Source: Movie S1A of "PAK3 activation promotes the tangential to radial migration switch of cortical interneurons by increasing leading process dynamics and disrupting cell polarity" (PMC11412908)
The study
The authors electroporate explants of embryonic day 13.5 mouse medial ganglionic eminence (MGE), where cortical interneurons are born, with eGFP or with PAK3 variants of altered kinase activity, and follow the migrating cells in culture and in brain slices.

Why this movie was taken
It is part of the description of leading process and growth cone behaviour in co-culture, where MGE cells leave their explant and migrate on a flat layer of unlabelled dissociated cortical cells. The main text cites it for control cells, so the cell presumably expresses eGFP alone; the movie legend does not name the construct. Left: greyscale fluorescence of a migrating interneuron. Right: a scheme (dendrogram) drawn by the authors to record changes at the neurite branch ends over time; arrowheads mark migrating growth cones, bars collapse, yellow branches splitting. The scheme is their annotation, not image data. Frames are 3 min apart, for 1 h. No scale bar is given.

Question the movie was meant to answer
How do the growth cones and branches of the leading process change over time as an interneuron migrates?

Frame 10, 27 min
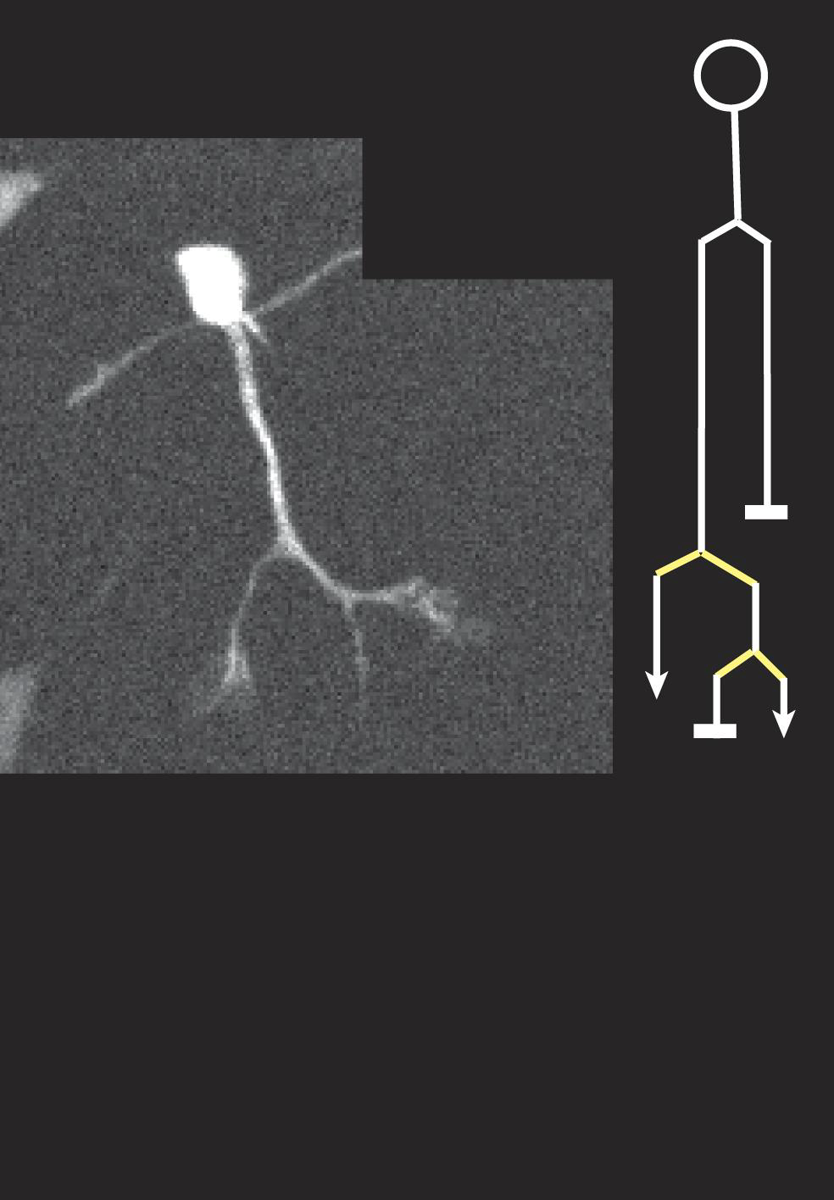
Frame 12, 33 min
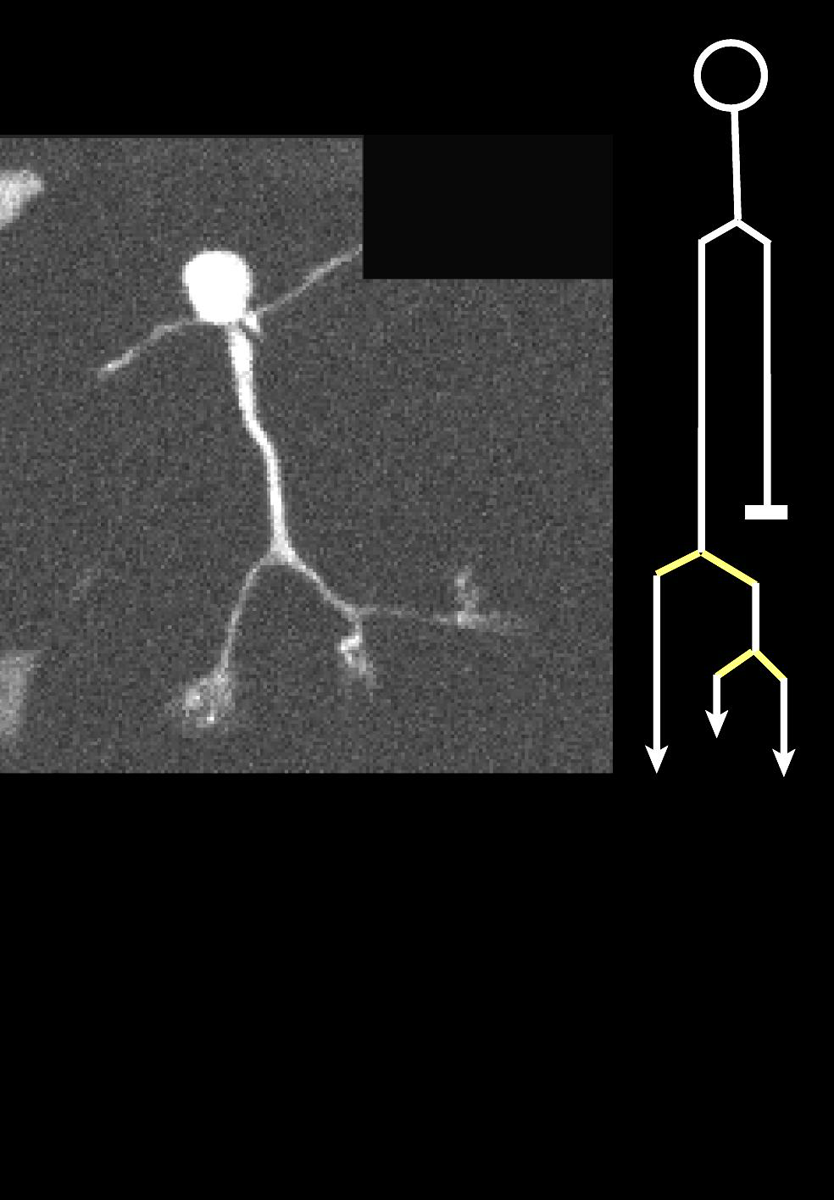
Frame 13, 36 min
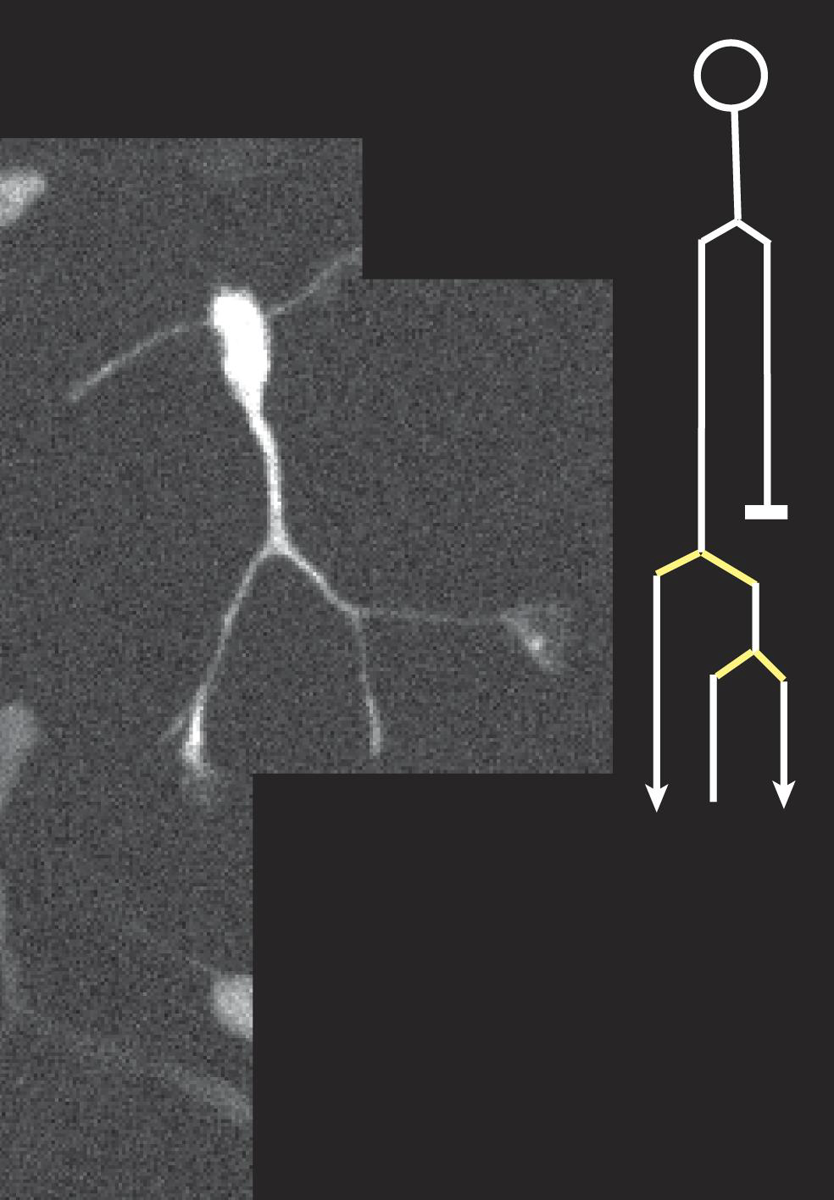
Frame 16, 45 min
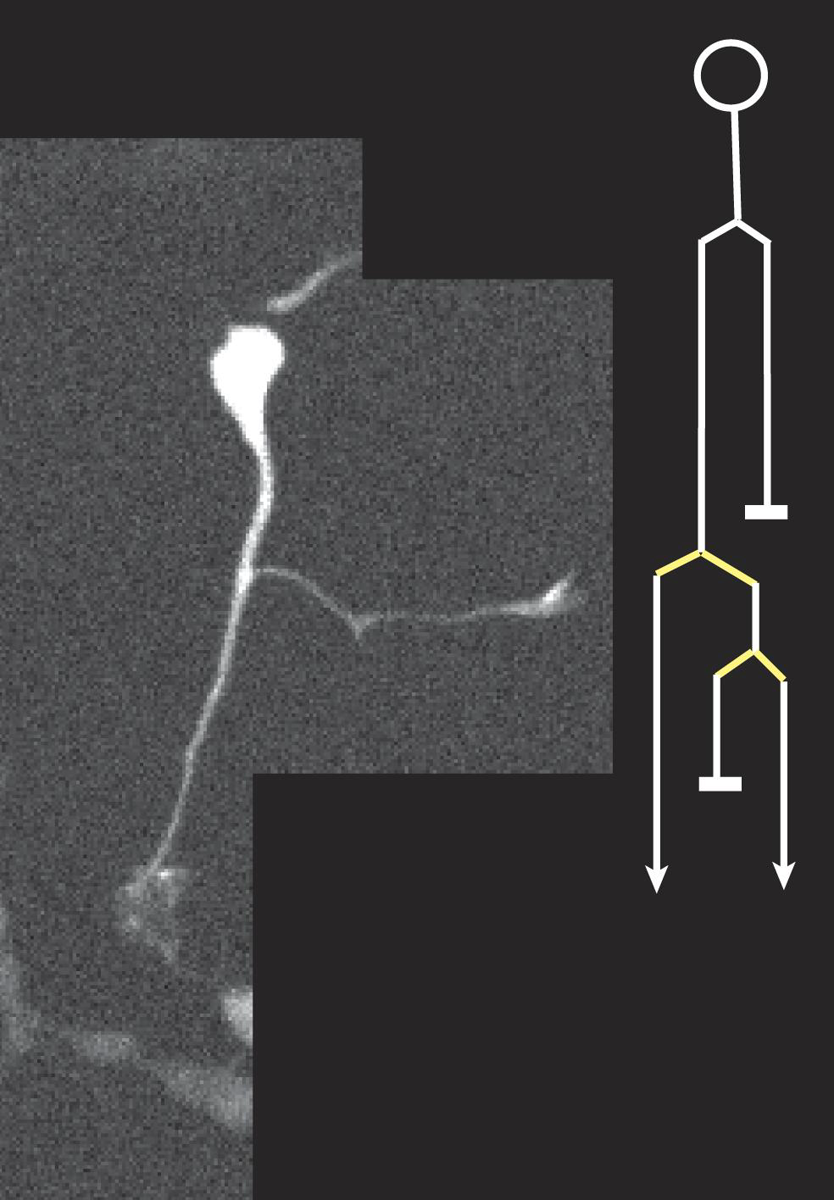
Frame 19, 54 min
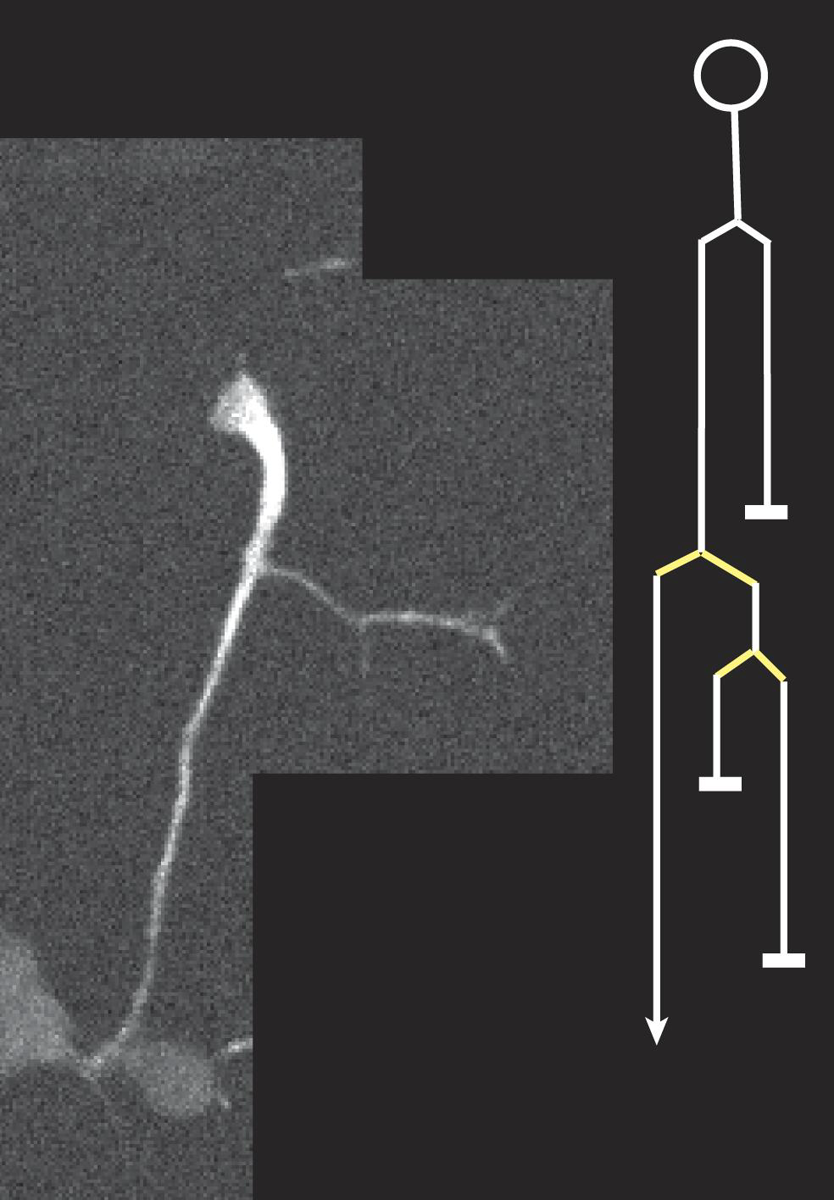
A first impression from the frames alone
The winning growth cone alternates between spread and narrow on every frame, as if cycling with a period of about 6 min. Seen: this growth cone is fanned at 27 min, narrow and bright at 30, spread and ruffled at 33, narrow at 36, finger-like and spread at 39, compact at 42, spread at 45 and drawn into narrow strands at 48. That is four consecutive cycles while the branch takes over. Established: growth cones cycle between lamellar spreading and consolidation. Inference: a fairly regular actin or contractility oscillator could drive stepwise advance and mark the dominant tip. The 3 min sampling sits at the limit for a 6 min period, so the true rhythm may be faster and aliased. Net tip advance does not clearly follow the spread phase.

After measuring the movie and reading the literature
Growth cone spreading alternates briefly, without proven rhythm
In one migrating neuron the leading tip widens and narrows on successive pictures for about 20 minutes, but one short run photographed every 3 minutes cannot show a 6-minute clock and is no stronger than irregular growth cone movement could give by chance.

A migrating cortical interneuron steers with a branched leading process. Here the older of two daughter branches becomes the leading tip, and its growth cone seems to fan out and narrow on alternate frames.

The alternation is real in this one cone. From 27 to 48 min it is fan, spindle, fan, spindle, fan, compact, fan, strands. Area near the tip goes 2671, 2380, 4153, 3028, 4073, 3301, 4479, 2053 pixels, with all six interior points turning at two thresholds. The first swing is weak, and the area pattern is lost at a stricter threshold, which places it in the thin lamella. Frame 12 has more contrast, but rescaling it lowers the area only about 7%.

A rhythm is not shown. The test that would decide, a control cone filmed faster, is not available. The same cone rises and falls once, slowly, between 9 and 24 min; over all measurable frames there are 9 turning points of 12, P = 0.37. A run of six or more appears in 11-22% of random traces of this length, and the observed run has P = 0.07. A 6 min period is the fastest that 3 min sampling can show, so any frame-to-frame irregularity looks like it.

One PAK3 kinase-dead cone filmed every minute shrinks and swells over several minutes. With tips set by hand, its area peaks at 20-26 min, with 4-15% of power at 5-8 min. It is another genotype and reporter. The PAK3-ca cone shows no evident 6 min rhythm by eye; the control 1 min movie labels myosin and could not be measured.

Some results go against my reading. Thinned to 3 min, the kinase-dead trace gave a run of six alternations in only 1 of 9 traces and none of eight; an earlier run of eight came from a faulty crop and is withdrawn. The losing cone in the main movie turns at only 3 of 6 points in the same frames, against 6 of 6 for the winner. One pair cannot tell a dominant-tip signature from chance. Spreading does not predict advance (n = 7).

The paper counts splitting, collapse and transient collapse and plots maximum cone size; I found no area trace or period in what I read. Fig. S1 could not be opened. Nearest work: axonal growth cone shape oscillates with a mean period of 30 min (PMC4353455). I conclude ordinary irregular spreading and consolidation (about 80%), with a fast oscillator possible (about 15%) but untestable here. The mechanism is untested.

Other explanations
1. A true oscillator near 6 min, or faster and aliased (about 15%). For: items (a) to (c) above. Against: absent at 9-24 min in the same cone; partly threshold-dependent; 6 min is the Nyquist limit, so any frame-to-frame irregularity takes this form; no such peak in the one cone measured at 1 min. Test needed: 10-20 s imaging of control cones; cannot be run here.
2. Focus, stitching or display artefact as the whole cause (about 5%). For: frame 12 is rendered differently and a tile edge is crossed near 36 min. Against: noise steady, peak survives rescaling, shapes change from fan to spindle, and narrow cones after 30 min are brighter per pixel (52-55 against 33-49 in spread frames at 4 SD), as when volume gathers.
3. Alternation marks or drives the dominant tip (not exclusive with 1). For: winner 6 of 6, loser 3 of 6 turning points in the same frames, one pair only. Against: the winner did not alternate before 27 min; advance does not follow phase (n = 7); one pair cannot separate this from chance.

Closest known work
PMC4353455 (opened, passages): nearest. Shape modes of cultured axonal growth cones oscillate with mean period 30 min, against shuffled controls; stronger and faster oscillation goes with faster growth. Same: repeated shape change of an advancing cone. Differs: axons, large sample, slower mean period; its shuffled controls average 0.0754 per min (about 13 min), so random traces look fast. Left as new: at most a faster cycle in an interneuron leading tip, which is not shown here.
PMC7642122 (opened, passages): MGE interneuron cone splitting and side branches at 2-2.5 min; no cone area oscillation in the passages read.
PMC13538037 (opened, passages): soma-initiated actin waves and oscillatory neurite growth in unpolarized pyramidal neurons; a different process.
PMC4522564 (opened): no match for 'growth cone'.
PMC5741660 (abstract opening only): actin waves cause transient cone retraction.
PMC8942371 (abstract opening only): Rac1/RhoA and protrusion-retraction cycles.

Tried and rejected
The first automatic kd crop missed the tip in a few frames (e.g. 9, 23); its 8-alternation run and its small lag-6 width correlation (0.22) were not carried over, and hand-set tips replaced it. The first losing-cone trace jumped to the lower branch and was redone. The 5.5 SD trace is unreliable at 12 min. Tip advance against area: no relation. Movie 2E outline and PAK3-ca cone viewed, not measured.

